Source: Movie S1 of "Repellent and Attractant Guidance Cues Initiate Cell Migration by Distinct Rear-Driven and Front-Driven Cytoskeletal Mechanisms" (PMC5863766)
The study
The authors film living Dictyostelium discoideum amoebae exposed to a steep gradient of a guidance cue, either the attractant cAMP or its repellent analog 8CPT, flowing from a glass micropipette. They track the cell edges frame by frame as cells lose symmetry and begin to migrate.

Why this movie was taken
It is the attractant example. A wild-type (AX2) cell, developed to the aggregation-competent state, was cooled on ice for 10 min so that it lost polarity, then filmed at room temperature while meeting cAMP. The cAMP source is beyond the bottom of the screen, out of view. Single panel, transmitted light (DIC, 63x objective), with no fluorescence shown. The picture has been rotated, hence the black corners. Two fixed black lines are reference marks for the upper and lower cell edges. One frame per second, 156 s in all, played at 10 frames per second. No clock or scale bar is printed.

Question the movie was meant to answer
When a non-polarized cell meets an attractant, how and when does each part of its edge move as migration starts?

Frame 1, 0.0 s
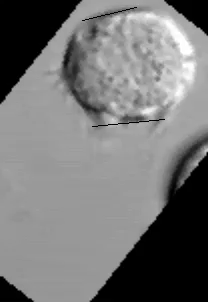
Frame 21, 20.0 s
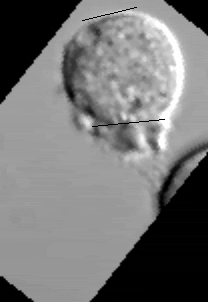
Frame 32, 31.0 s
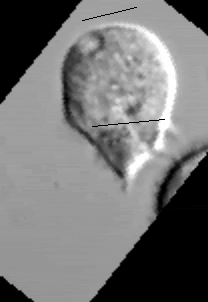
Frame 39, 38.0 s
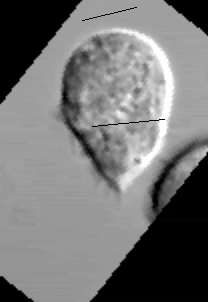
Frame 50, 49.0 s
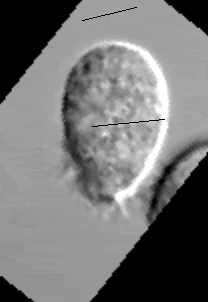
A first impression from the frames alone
An internal landmark lies on the future rear side before the rear moves. Seen: a rounded clear structure becomes recognisable near the future rear by about 13-17 s, is sharper at 22-31 s, and may be faintly present earlier. It is there before the rear clearly withdraws. Later vesicles appear at nearly the same relative place (about 66-80 s and 117-151 s). Established: the contractile vacuole tends to sit at the rear of migrating Dictyostelium cells. Inference: a cell that looks non-polarized by outline may keep a hidden internal axis after chilling, or organelles may reorient within seconds, before the rear edge moves. Coincidence is possible in one cell, and the structure's identity is unproven.

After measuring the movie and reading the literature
Water vacuole off-centre before rear moves
In one chilled amoeba meeting an attractant, a clear vacuole already lies in the half that becomes the rear when the film starts, but it is well off the rear pole, the edge that first pulls in is on the other side, and one cell cannot show that its position predicts the rear.

The claim that vacuole position marks the future rear needs many cells with a marker and random pipette angles. That test cannot be run here: there is one cell, 0 of 3 other movies repeat it, and the edge measurement I could run went against it.

What is seen is sound. A clear vacuole is present from the first frame, with shading opposite to the cell's own, as expected of a watery compartment. It tracks from frame 26 back to frame 1 with a drift of a few pixels and disappears between frames 38 and 40. Its contrast beat every random point in six of ten sampled frames and at least 97% in the rest. Frame 3 is the paper's time zero, so it precedes the paper's symmetry break by about two seconds. A rear site later fills into a ring and empties at about frame 153. Repeated filling and sudden loss at the cortex suggest a contractile vacuole; that identity is inferred.

What is not seen is a marker of the rear. The vacuole was 51° from the point opposite the first protrusion, or about 65° from the rear defined by later travel. Chance alone puts a vacuole that close in 28% or 36% of cells. The angle narrowed later mainly because the cell's centre moved. The first edge to pull in was the right side, at frames 7-10; the edge beside the vacuole followed at 13-19 and the top at 23. By frame 40 the right had moved about twice as far as the vacuole side. The paper's legend also says retraction begins at one side. In partial favour, the vacuole-side edge may move a few frames before the top. The later patch at 66-80 s that the first reader counted as the same place is in the front half.

The paper shows the vacuole in Fig 1H without comment. Its supplement points both ways: one cAMP cell has rings at both ends before polarizing, another has one in the rear while moving. A published review already reports that the contractile vacuole moves to the rear during polarization and to the low-cAMP side when the cytoskeleton is disrupted. What is left as new is one off-axis example in a chilled cell. Chance position of an ordinary vacuole explains it best; gradient placement before filming and memory of an earlier axis remain untested.

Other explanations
1. Gradient-driven placement before shape change (about 17%). For: review reports accumulation on the low-cAMP side even with cytoskeleton disrupted. Against: already in place in frame 1, no relocation in pixels; exposure before frame 1 unknown.
2. Memory of polarity from before chilling (about 8%). For: in place before the symmetry break. Against: no pre-chill frames; first retraction is on the other side.
3. Not a contractile vacuole, e.g. macropinosome or endosome (about 15%, a question of identity, separate from position). For: no marker. Against: sudden loss at the cortex, later refill at the rear.
4. DIC or compression artefact (under 3%). Against: tracked through frames 1-39 with reversed shading.

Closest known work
PMC9344532 (2022 review, passages opened): the contractile vacuole redistributes to the rear during polarization and collects on the low-cAMP side when the cytoskeleton is disrupted. Same: species, cue, rear bias. Different: marker used; the passages read do not time it against first rear retraction in chilled cells. Its primary source (Fadil et al. 2022) was not found or read. PMC9179490 (abstract only): centrosome rearward of the nucleus. Left as new: one off-axis example about 2 s before the symmetry break in a chilled cell.

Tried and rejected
Whole-cell template search locked on to the bright edge and neighbour. First tracking stuck on the lower reference line or drifted to the left edge; replaced with lines interpolated out. Automatic masks merged with the neighbour after about frame 33, and their bounding boxes include filopodia, so edge timing was redone by angle. That analysis is threshold dependent at 15-30° (onset 18-26) and unreliable at 51°. At x=140-150, the fixed-column top edge could be biased by the upper reference line.

